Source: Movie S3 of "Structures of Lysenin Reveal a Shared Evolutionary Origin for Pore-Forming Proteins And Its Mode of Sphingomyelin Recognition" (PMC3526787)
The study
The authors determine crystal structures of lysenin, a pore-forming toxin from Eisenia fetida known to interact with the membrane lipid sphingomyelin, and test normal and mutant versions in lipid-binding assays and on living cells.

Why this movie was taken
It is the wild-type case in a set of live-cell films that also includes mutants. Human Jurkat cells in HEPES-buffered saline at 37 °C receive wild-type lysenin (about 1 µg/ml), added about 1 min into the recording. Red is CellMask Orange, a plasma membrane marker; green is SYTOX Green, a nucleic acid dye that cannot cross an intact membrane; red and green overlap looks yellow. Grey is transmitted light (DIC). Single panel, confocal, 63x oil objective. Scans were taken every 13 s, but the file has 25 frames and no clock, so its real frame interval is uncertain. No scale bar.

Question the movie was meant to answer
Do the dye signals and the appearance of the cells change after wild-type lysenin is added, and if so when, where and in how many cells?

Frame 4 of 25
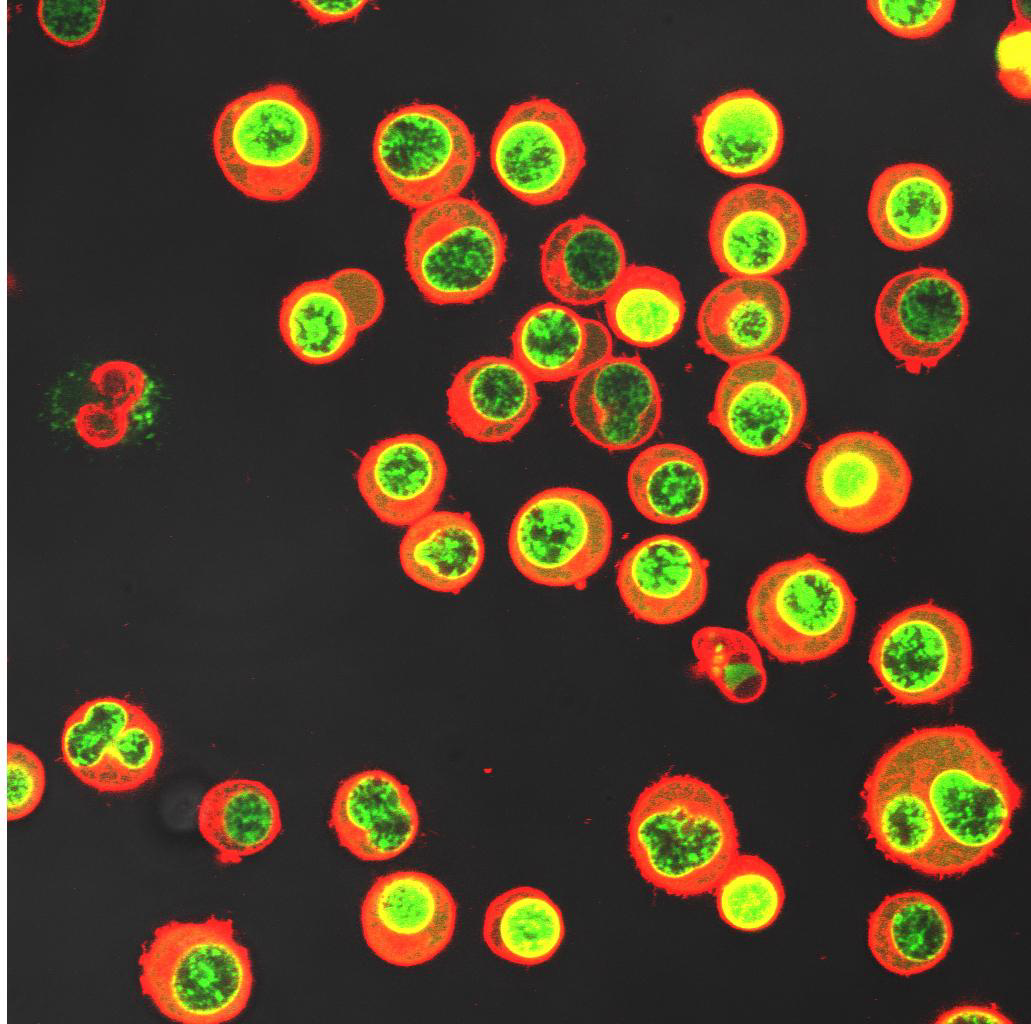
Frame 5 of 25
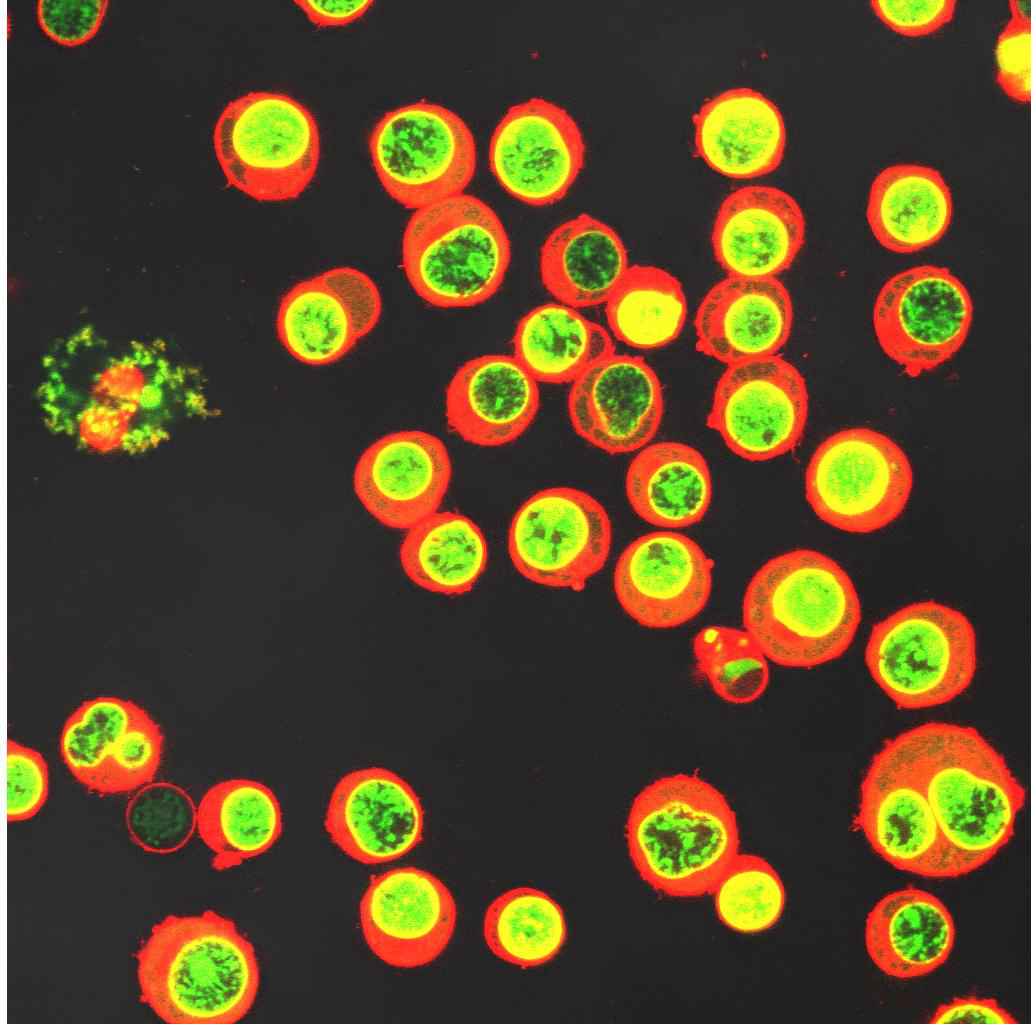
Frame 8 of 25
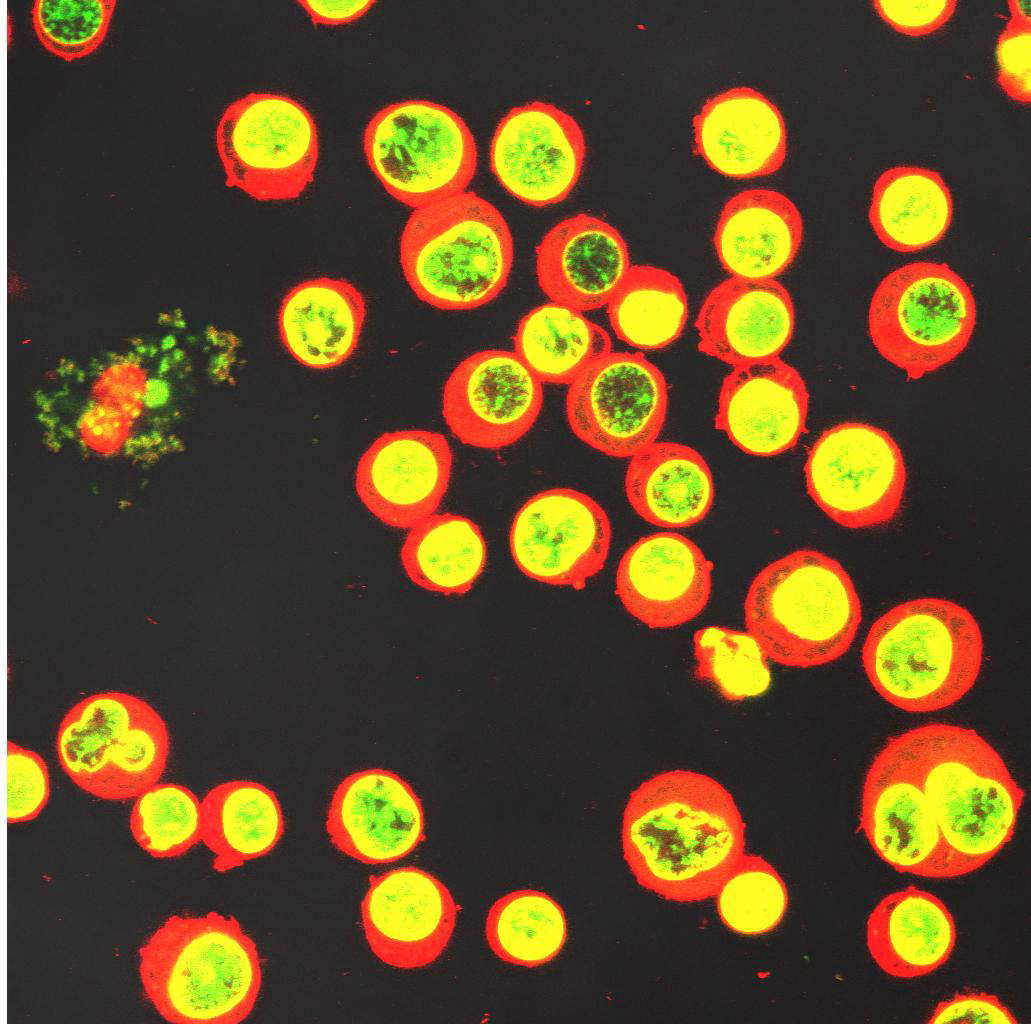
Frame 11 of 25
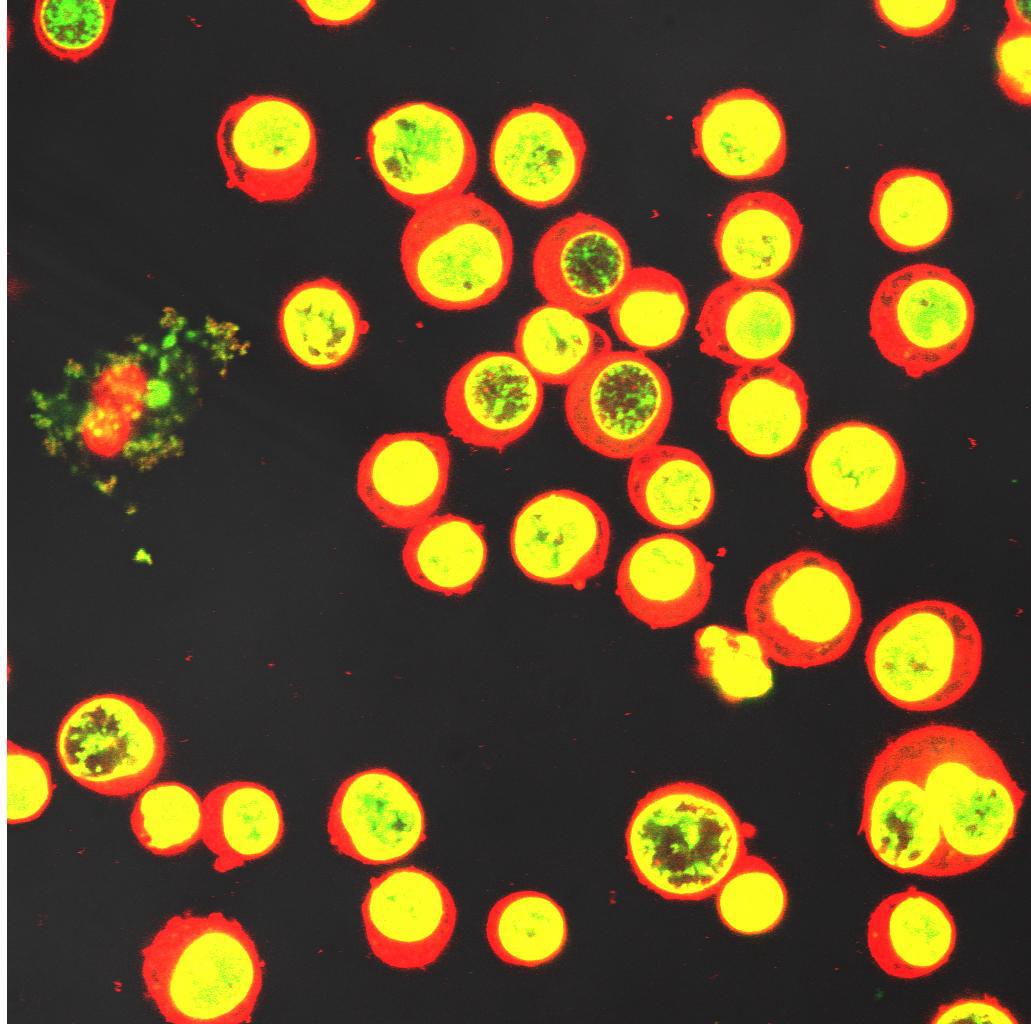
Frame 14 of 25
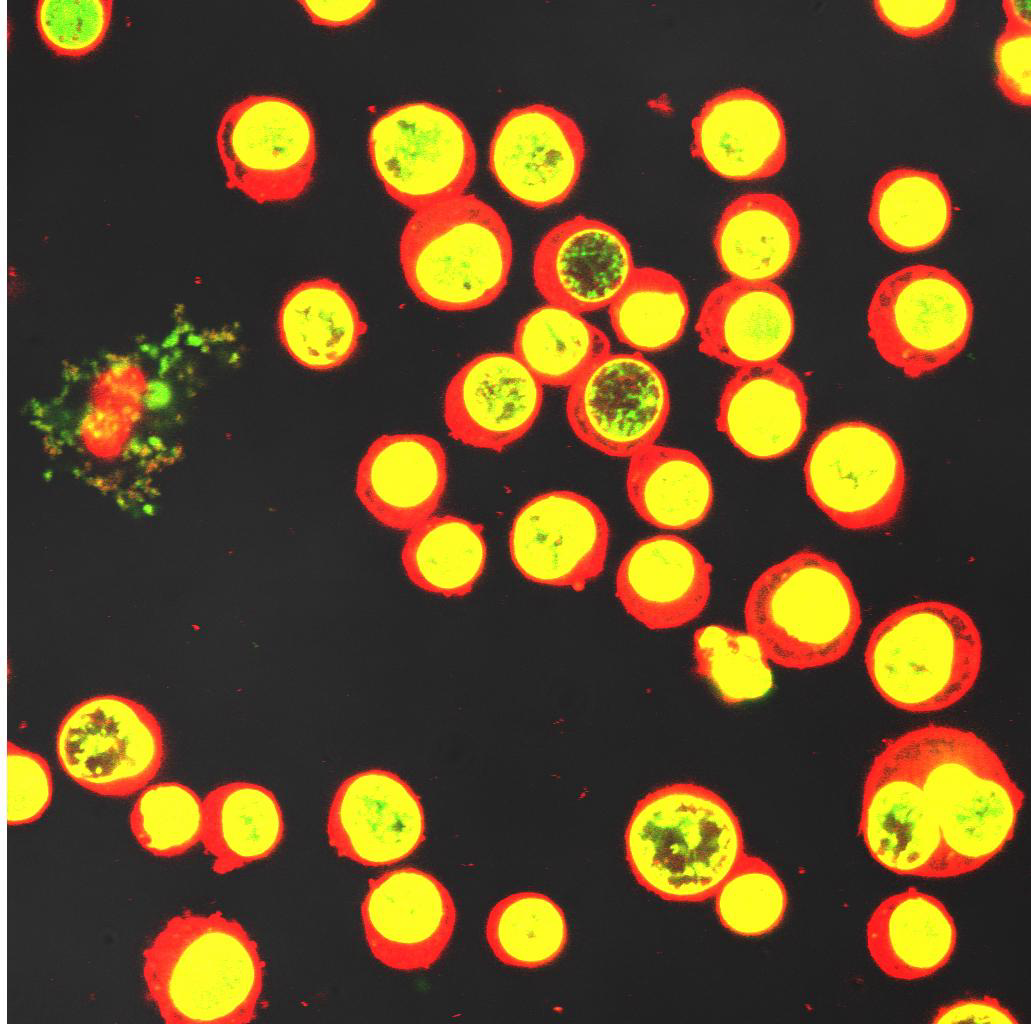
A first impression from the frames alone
Nuclei round up and swell while the permeabilised cell does not. Seen: the low-field nucleus smooths and expands mostly within two frames, leaving a thin cytoplasmic rim, and the lobed nucleus merges into one rounded outline. Both changes come several frames after membrane breach. Known: nuclear volume and chromatin compaction respond to ion balance and to cytoskeletal constraint. Inference: cation exchange through the pores, or loss of cytoskeletal or lamina constraint, releases the envelope at a threshold. The delay and the speed are the unexplained parts.

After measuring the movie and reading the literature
Nuclei swell as some toxin-hit cells deflate
In one film of human Jurkat cells given an earthworm toxin, 11 of 34 tracked cells ballooned and then shrank, and in 10 of those 11 the biggest later jump in nuclear size came within one frame of the moment the cell was largest; why is untested.

First, what failed or could not be run. The link described below does not repeat in the mutant films, and nuclear volume and cytosol loss cannot be measured from one plane without a cytosolic tag. The mechanism is therefore inference.

Both named nuclei do what the first reader saw. The low one stays folded until frame 8 although SYTOX entered by frames 4-5, then gains 41% in area in two frames and rounds up. The lobed one swells more gradually and its lobes fuse at frames 9-10. For the low nucleus two thresholds agree, and dark space inside it more than doubles while the dye brightens, so it is not bloom.

The title's second half is wrong: these cells change size. The low cell grows from 11538 to 13721 px over frames 5-8, then deflates to 11472 by frame 10 as its nucleus expands. Another cell repeats this at frames 12-14, visible by eye. I then picked cells only for swelling followed by deflation: 11 of 34 tracks. In 10 of 11 the largest nuclear step after the first fell within one frame of the cell-size peak (chance 47%, p=0.0004). Order is less clean: seven steps came at or after the start of deflation, three one frame before, one five frames before. A stricter edge threshold keeps only three cells, all coincident.

My reading, at about one in two, is two-stage lysis: small pores swell the cell, a larger failure deflates it, and once large cytosolic molecules leave, the nucleus draws in water. It would explain the delay. Against it, pooled WT nuclear and cell steps are unrelated (rho 0.11) and positively related in mutants, cytoplasmic green loss does not predict nuclear growth, and only 8 of 16 strongly growing WT nuclei sat in shrinking cells. A collapsing cell that flattens its nucleus would give the same timing and is not excluded; slow ion effects and loss of cytoskeletal restraint also remain.

Plain nuclear enlargement is strongest in wild type: median 1.25 from before breach (n=25), against 1.14, 1.08 and 0.99 in three mutants.

The paper reports SYTOX timing only, and Figure 4A stops at 65 s, before the change. The principle is known: released nuclei change volume with the surrounding polymer concentration, and nuclei round up at membrane rupture in pyroptosis, though they condense. What remains new is the timing, in 11 selected cells of one film. I score it as a new case of a known kind.

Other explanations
1) Flattening, rotation or focus change as the cell collapses, 3D nuclear volume constant: about 0.18. One plane only; predicts the same timing, so not excluded. Against: neighbouring nuclei stay constant and steps fall at different frames.
2) Ion exchange loosening chromatin (the reader's first mechanism): about 0.15. SYTOX enters by f4-5 yet the low nucleus stays folded to f8; a slow ion effect could still add, and could suit the nuclei that grow before deflation. Untested.
3) Loss of actin or lamin restraint (the reader's second): about 0.12. Could release at a threshold; no reporter. Not exclusive with the best explanation.
4) Bloom of saturated green: excluded as sole cause for the low nucleus (two thresholds, shape, growing dark space); may add a few percent elsewhere.
5) Splice or display rescale: no jump in background or saturation at f8-11.

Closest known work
Nearest opened: PMC2762040 (passages): digitonin-released mammalian nuclei keep their volume in concentrated polymer and volume varies with polymer concentration; it cites permeabilised macrophages whose nuclear size depends on macromolecules. Same principle; different in using released nuclei with no toxin and no live timing.
PMC6294780 (opened passages): in pyroptosis nuclei round up together with plasma membrane rupture but condense. Rounding and timing same, size change opposite.
PMC9410708 (opened passages): colloid osmotic theory of nuclear size, fission yeast, intact cells.
PMC7914786 (opened): lysenin on monocytic cells; keyword search returned nothing on nuclei.
PMC13419497: abstract opening only, not opened.
What is left as new: only the single-cell timing, nuclear step near cell deflation after a pore-forming toxin, in 10 of 11 selected cells of one film. Nine searches found no such report; they cover titles and abstracts of open papers.

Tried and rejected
General haze loss as predictor of nuclear growth: none (rho -0.04, n=328, p=0.45). A general rule that nuclei grow as cells shrink: rejected; WT rho 0.11, p=0.06, mutants +0.23 to +0.39. A sudden step as universal: rejected; 12 of 34 WT tracks have a step over 10% after the second bright frame, against 2/35, 5/37, 5/53 and 0/6 in the mutants. Repeat of the deflation link in mutants: failed. First watershed tracking merged cells and was replaced. Saturated channels prevent reading nuclear dye amount or cytoplasmic red.

